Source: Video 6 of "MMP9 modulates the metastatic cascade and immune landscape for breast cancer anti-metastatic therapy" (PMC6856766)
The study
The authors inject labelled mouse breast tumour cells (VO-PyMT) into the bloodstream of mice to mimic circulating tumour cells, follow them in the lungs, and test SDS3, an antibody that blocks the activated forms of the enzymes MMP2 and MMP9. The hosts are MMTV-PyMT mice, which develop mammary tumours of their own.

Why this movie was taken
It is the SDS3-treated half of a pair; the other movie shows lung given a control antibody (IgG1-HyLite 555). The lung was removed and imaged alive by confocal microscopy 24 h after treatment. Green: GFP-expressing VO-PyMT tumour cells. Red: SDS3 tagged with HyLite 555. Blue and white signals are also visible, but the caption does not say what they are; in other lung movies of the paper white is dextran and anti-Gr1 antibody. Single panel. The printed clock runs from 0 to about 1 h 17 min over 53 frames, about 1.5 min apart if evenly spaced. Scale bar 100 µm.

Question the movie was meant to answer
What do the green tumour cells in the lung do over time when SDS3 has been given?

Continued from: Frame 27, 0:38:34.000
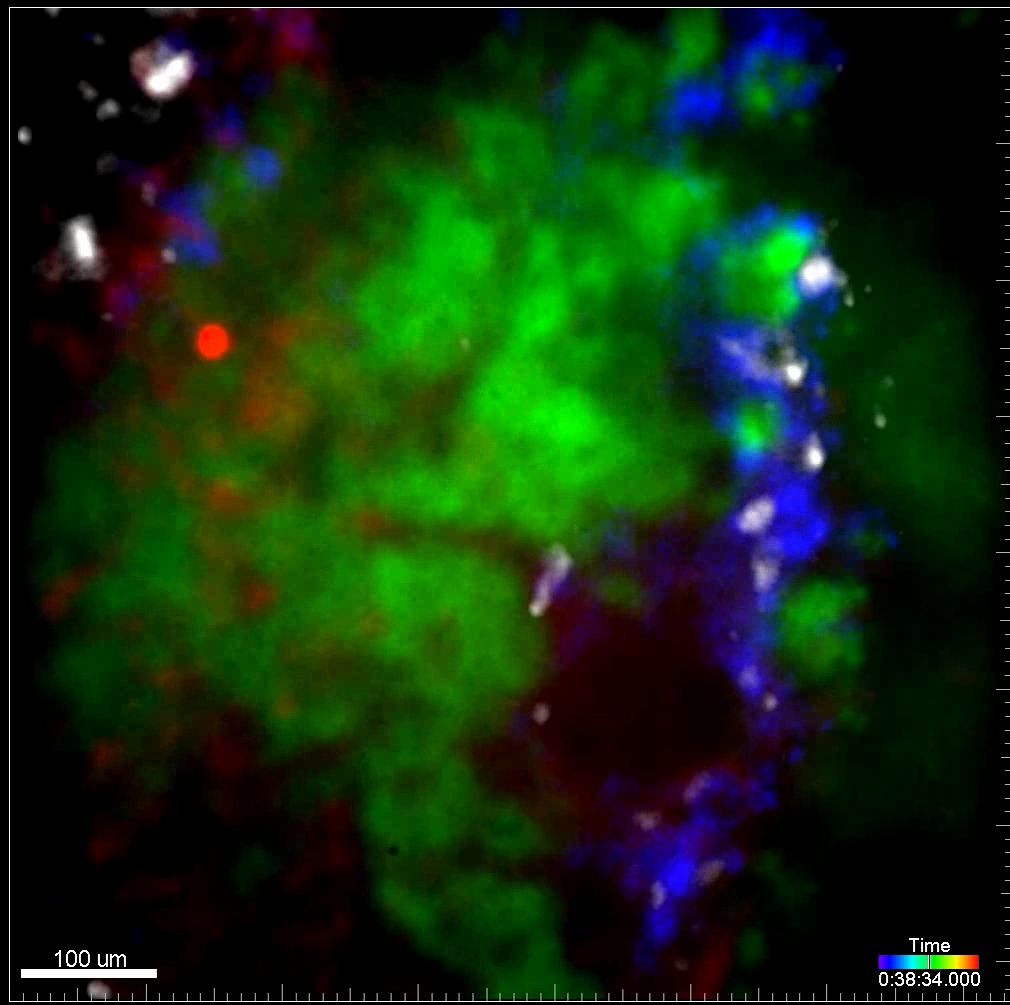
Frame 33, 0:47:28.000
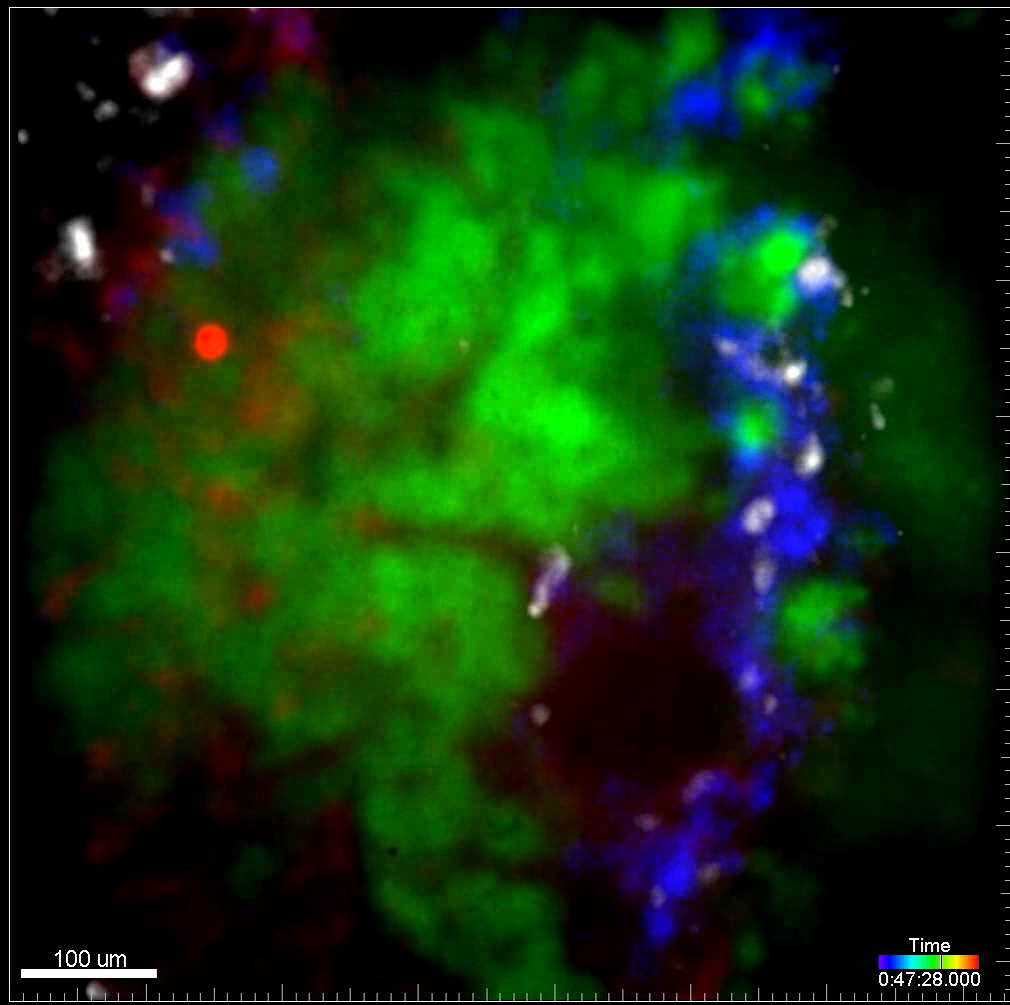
Several attached host bodies change in brightness without travelling. The elongated one at the end of the cleft brightens and its lower tip sharpens, continuing a gain that began before 25 minutes. High in the border band, another loses its diffuse glow and leaves a thinner streak with a brighter tip, while one just outside the small GFP-positive cluster below broadens. The large body attached to the upper flank cluster begins to dim. The slanted body lower in the band keeps its outline, so neither a uniform focus change nor bleaching explains all this. Local tilt or depth shifts would; so would attached cells flexing. None patrols.

The tumour clusters stay whole, but not fixed. The upper flank cluster has moved about 4 µm toward the colony since the start, with its host neighbour. The lower cluster's outer border lies 5-6 µm farther out, and its GFP-positive area is about a quarter larger once overall GFP brightness is allowed for. Host signal around it grows too, so tissue entering the focal plane remains likelier than invasion. Rates near 0.1 µm per minute therefore cannot be excluded. SDS3 stays in the same patches, which does not demonstrate inhibition.

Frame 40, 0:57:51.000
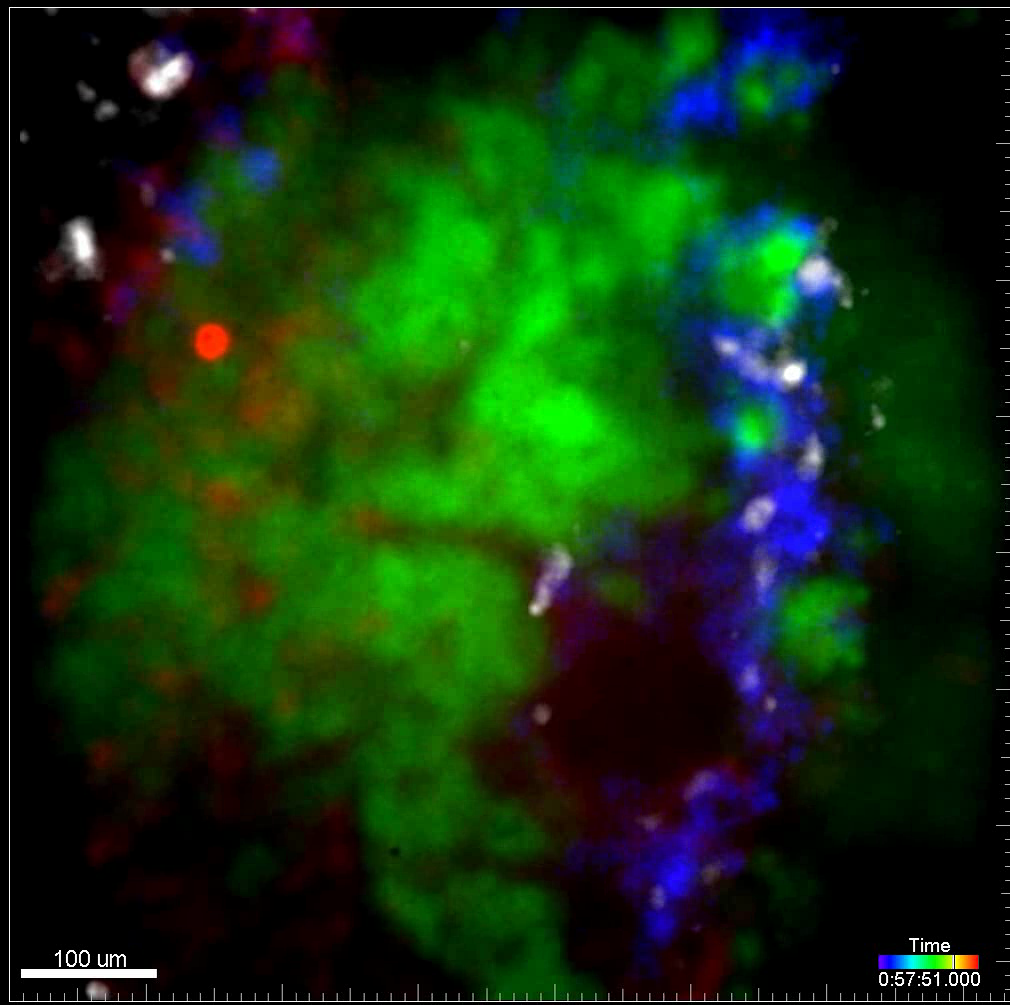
The tumour cells stay in their clusters while a few attached host bodies beside them change in place. High in the border band, the thin streak with a bright tip fills in over these ten minutes: its tip becomes brighter and rounder, and its shaft thickens until the two look continuous. An attached host cell drawing material toward one end could do this, as could a cell settling into the focal plane or two touching cells. Just below, a neighbour unevenly dims and narrows, and the large body attached to the upper flank cluster keeps dimming, so local tilt is still possible. The slanted body lower in the band flickers in brightness with little net change in shape.

After nearly 58 minutes no cell has left a flank cluster. The lower cluster's outer border lies 5-7 µm beyond its starting place, equivalent to roughly 0.1 µm per minute, but the upper cluster has shifted about 4 µm toward the colony together with host tissue. Tissue deformation is thus as large as any crawling that could be claimed. The SDS3 patches also persist, leaving its contribution unresolved.

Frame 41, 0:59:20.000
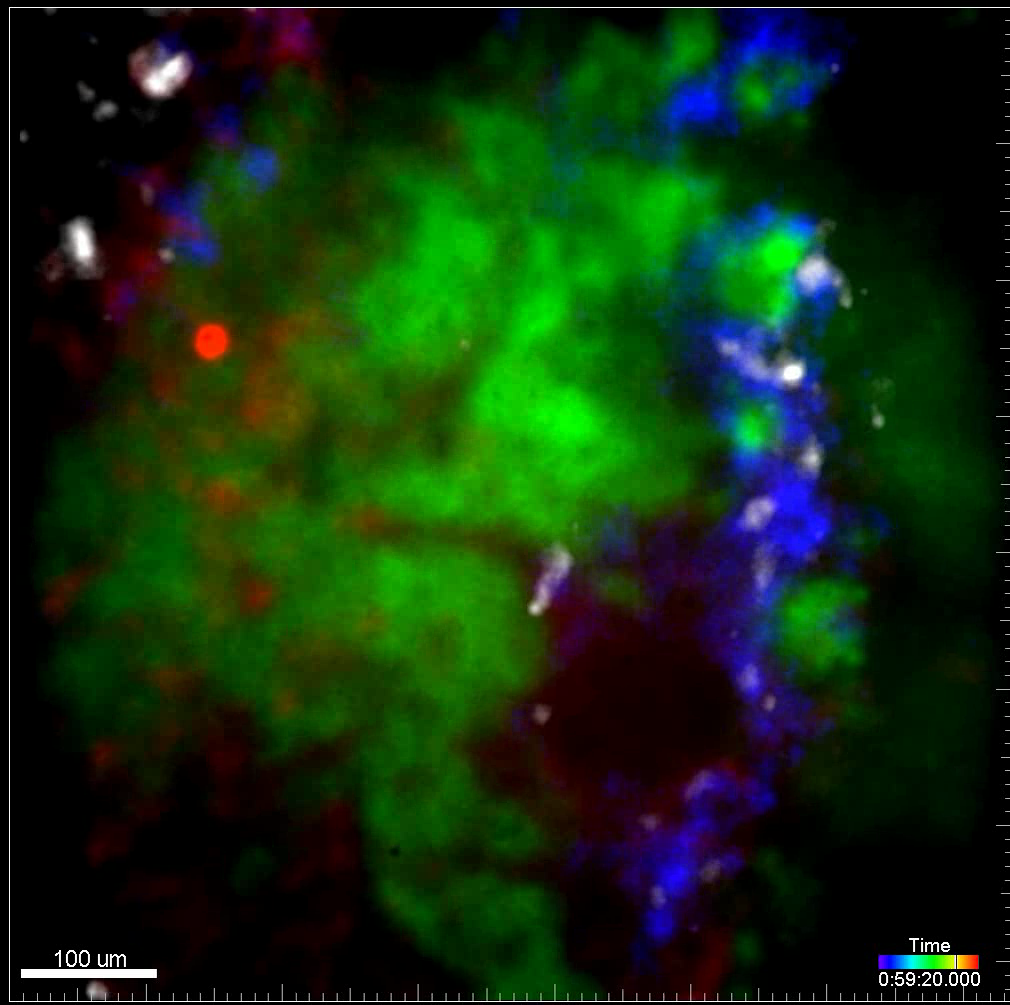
The tumour cells and their neighbours do not visibly change over this minute and a half. The colony's lobes and clefts and the flank clusters keep their places, and small differences in GFP texture inside the dense mass are no larger than frame-to-frame flicker, so they are not evidence of cells exchanging places. An interval this short adds almost nothing about how fast tumour cells can crawl.

The attached host bodies also stay put. The slanted one in the border band keeps its outline. Higher up, the streak's shaft looks a little fainter while its bright tip holds its brightness, so the filling-in described at 58 minutes may be partly a depth effect rather than a cell drawing material to one end. The SDS3 patches are unchanged.

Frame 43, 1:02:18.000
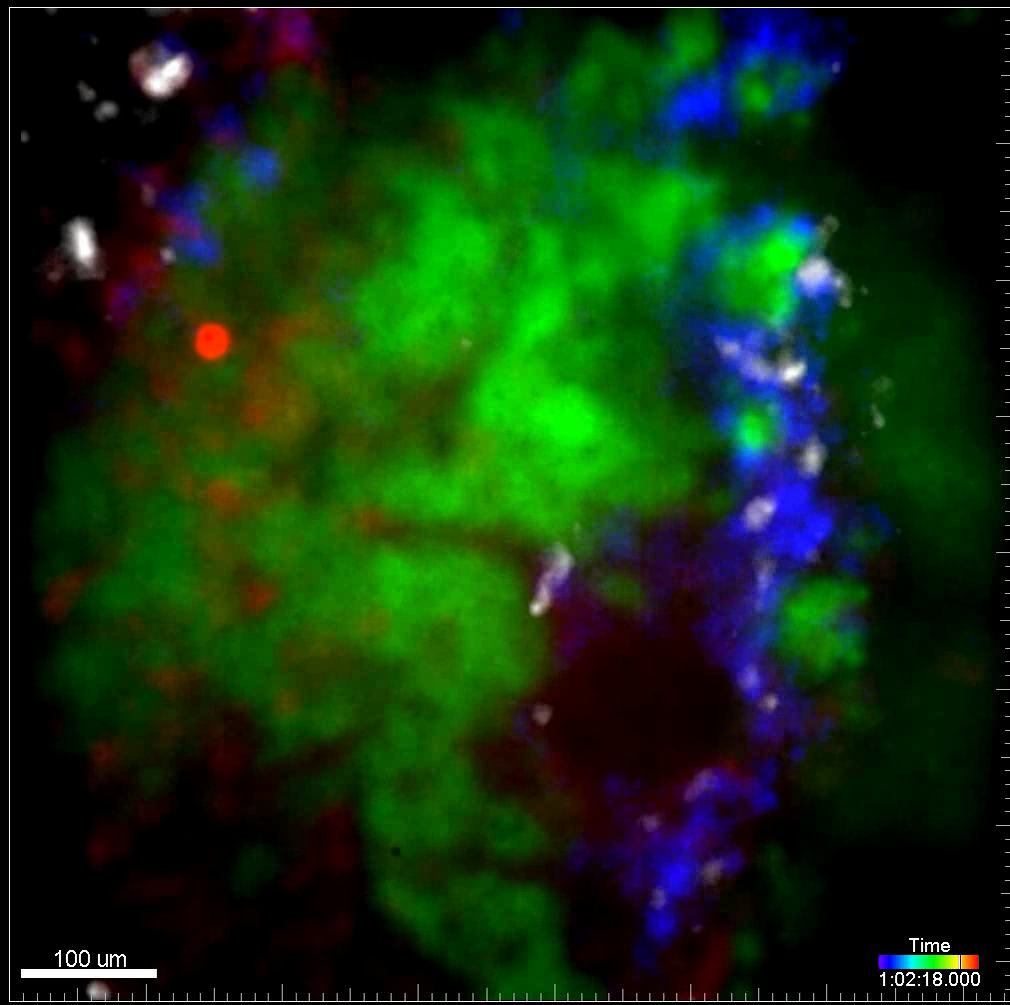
The host body high in the border band temporarily loses much of its compact bright tip. The tip fades and becomes angular, mostly in the last minute and a half, while the adjoining shaft becomes clearer and merges with it. A living attached cell spreading its contents back along its length could do this, but so could a slight change of depth or two touching cells shifting against each other; one dimmer time point cannot decide. The slanted body lower in the band and the elongated one at the cleft barely alter, so the change is local, and no host body travels.

The tumour cells show no response: even the GFP-positive cluster just below that streak keeps its place and outline. After 62 minutes the lower flank cluster's outer border lies about 6-7 µm beyond its starting place. Its surrounding host signal has expanded too and the upper flank tissue has shifted by several micrometres, so this cannot be called crawling. SDS3 stays in the same patches.

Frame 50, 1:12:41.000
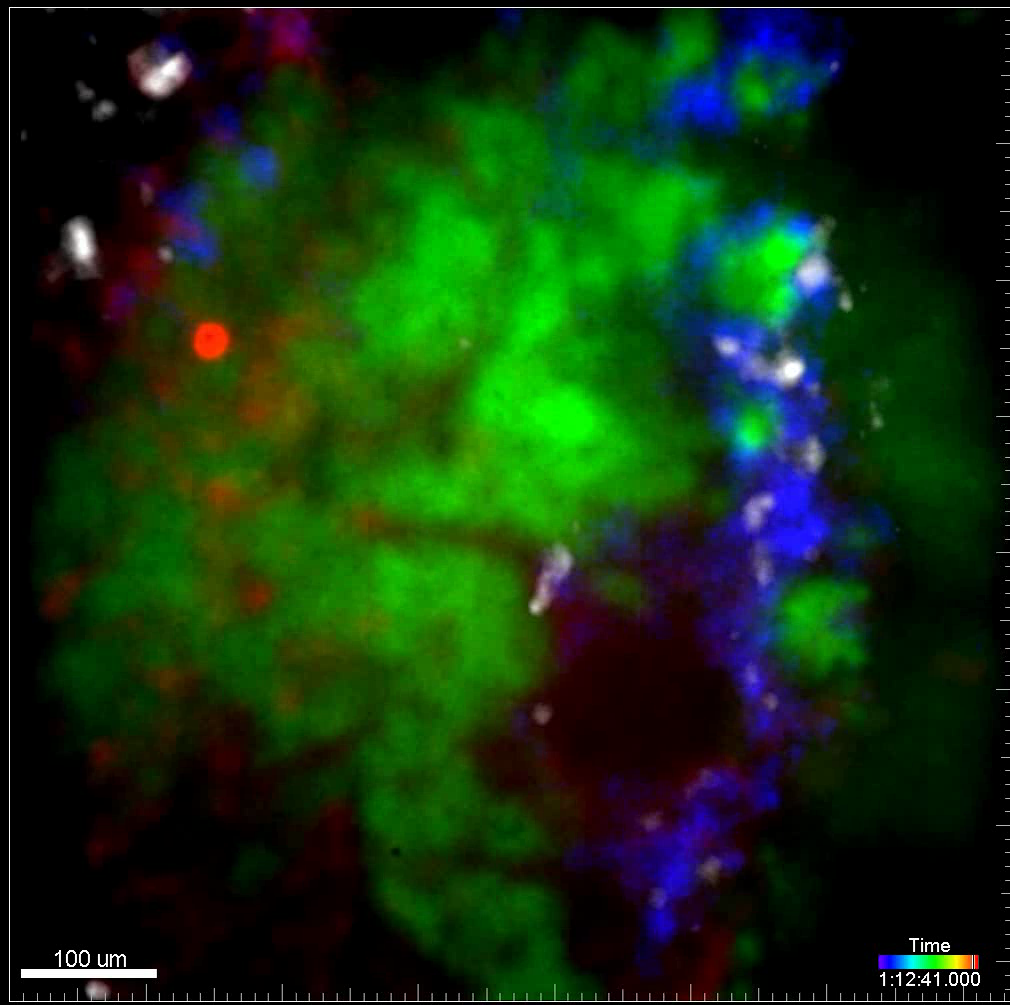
The host body high in the border band now has a compact bright spot at each end. The spot at the colony-facing end sharpens over these ten minutes. The opposite tip brightens again within the first three minutes and then remains compact, though its brightness fluctuates. The two ends lie about 50 µm apart, too far for one ordinary neutrophil. Two or more touching cells are therefore more likely than one cell moving its contents, though a long macrophage or dextran in a small vessel could also fit. Lower in the band, the slanted body briefly brightens near 65 minutes, then becomes dimmer and slightly narrower without net travel, as if slipping gradually out of focus or shrinking.

The tumour cells show no answering response: no cell leaves a flank cluster. After nearly 73 minutes the lower cluster's outer border lies about 7 µm beyond its start, yet the upper flank tissue has shifted by 4-6 µm toward the colony, so deformation is large enough to hide or mimic crawling near 0.1 µm per minute. Unchanged SDS3 patches beside them still do not show that inhibition is the cause.

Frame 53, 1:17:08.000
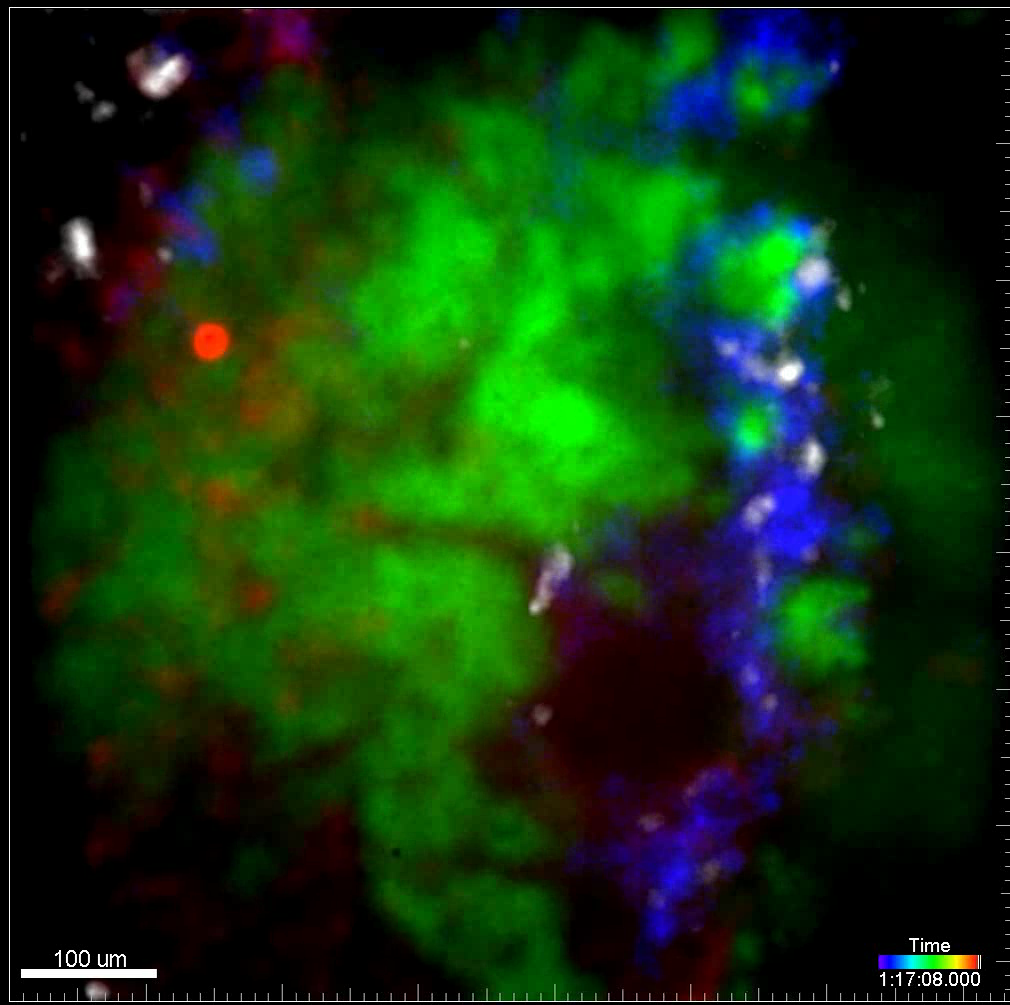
The tumour cells end the movie still in their colony and clusters, but the tissue holding them has deformed. Over 77 minutes the uppermost cluster moves about 8 µm toward the colony, the upper flank cluster and its attached host body 5-7 µm, and the colony's far lower part about 5 µm the opposite way. The lower flank cluster looks fuller, its outer border 7-8 µm farther out, while host signal grows around it and far-corner bodies shrink. Tilt and deformation explain this together better than invasion, though slight spreading cannot be excluded. In live mouse lungs, spreading breast tumour cells were largely immobile, the fastest projected at about 0.06 µm per minute (PMC8811052). That would be only 5 µm here, so this stillness is not evidence that SDS3 slowed them.

The attached host bodies still change without travelling. High in the border band, the colony-facing spot fades over about three minutes while the opposite tip stays bright. Their independent behaviour again favours separate touching cells. Just outside the small GFP-positive cluster below, another body brightens and sharpens, mostly in the last three minutes. It could be an attached cell rounding up, but fading on the colony side with brightening farther out also fits slight tissue tilt.

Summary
Circulating tumour cells lodge in lung vessels, and survivors can build colonies among the air sacs. Elsewhere, active MMP2 and MMP9 have been shown to help such cells cut matrix and invade; SDS3 blocks these active forms. Here the VO-PyMT cells already form a large lobed colony at 0:00, with smaller GFP-positive clusters along its flank. To 1:17, the lobes, clefts and clusters keep their arrangement and GFP. SDS3 stays patchy, mainly on the side away from the host-signal band, with a weaker haze around the GFP-poor round region.

Attached host bodies change in brightness and outline without travelling far. One in the band brightens and dims around 0:31, then slowly narrows; the one at the cleft brightens until about 0:47; the one beside the upper flank cluster dims between about 0:38 and 1:02; a streak higher in the band changes from about 0:47.

The tissue slowly deforms. The upper flank cluster and its host body shift together by about 5-7 µm toward the colony, the uppermost cluster by about 8 µm, and the colony's far lower part by about 5 µm the opposite way. Crawling slower than about 0.1 µm per minute cannot be separated from this.

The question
After SDS3, the tumour cells largely stay where they are. No cell or cluster visibly leaves the colony, and the flank clusters remain distinct at 0:00, 0:16, 0:38, 0:59 and 1:17. The lower cluster's outer edge ends 7-8 µm farther out and its GFP-positive area looks about 40% larger once overall GFP brightness is allowed for. Host signal expands around it and tissue shifts are as large, so I would not call it invasion.

The movie answers partly. It shows no large-scale dispersal over 77 minutes, but single cells inside the dense colony cannot be followed. In live mouse lungs, disseminated breast tumour cells were largely immobile even without this antibody, the fastest projected at about 0.06 µm per minute (PMC8811052), so stillness for 77 minutes does not show that SDS3 acts. The authors caption the control-antibody lung as showing increased migration. In that movie the whole field drifts by some 20 µm and parts fade, and once drift is allowed for I cannot pick out cells clearly travelling farther than here. Removal from the body, cohesion or confinement could also hold the cells.

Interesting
1. SDS3 concentrates in patches on one side of the colony, with little around the upper flank clusters and a haze near the round region. This could reflect local active enzyme, uneven vessel access or leakage. The pattern is clear; its cause is uncertain, because control IgG in the companion lung is patchy too. Test by giving both antibodies with separate labels in one lung, with in situ gelatin zymography and vessel staining.

2. The host signal nearly doubles along the outer part of the lower rim of the GFP-poor round region, mostly between 0:16 and 0:47, and spreads outside the lower flank cluster through the movie. Host cells may be spreading around an airway or vessel, or tissue may be rotating into view. I have low confidence in movement. Test with three-dimensional imaging and endothelial, airway and myeloid markers.

3. Bright bodies in the far corner shrink steadily, the two largest by about 30-40%, and a small one has almost vanished by 1:17, while new specks of the same signal appear outside the upper flank cluster from about 0:16-0:25. Dying or moving phagocytes could do this, but tilt explains both. I am fairly sure of the changes, not of their cause. Test with depth stacks, a viability dye, and separate Gr1 and dextran labels.

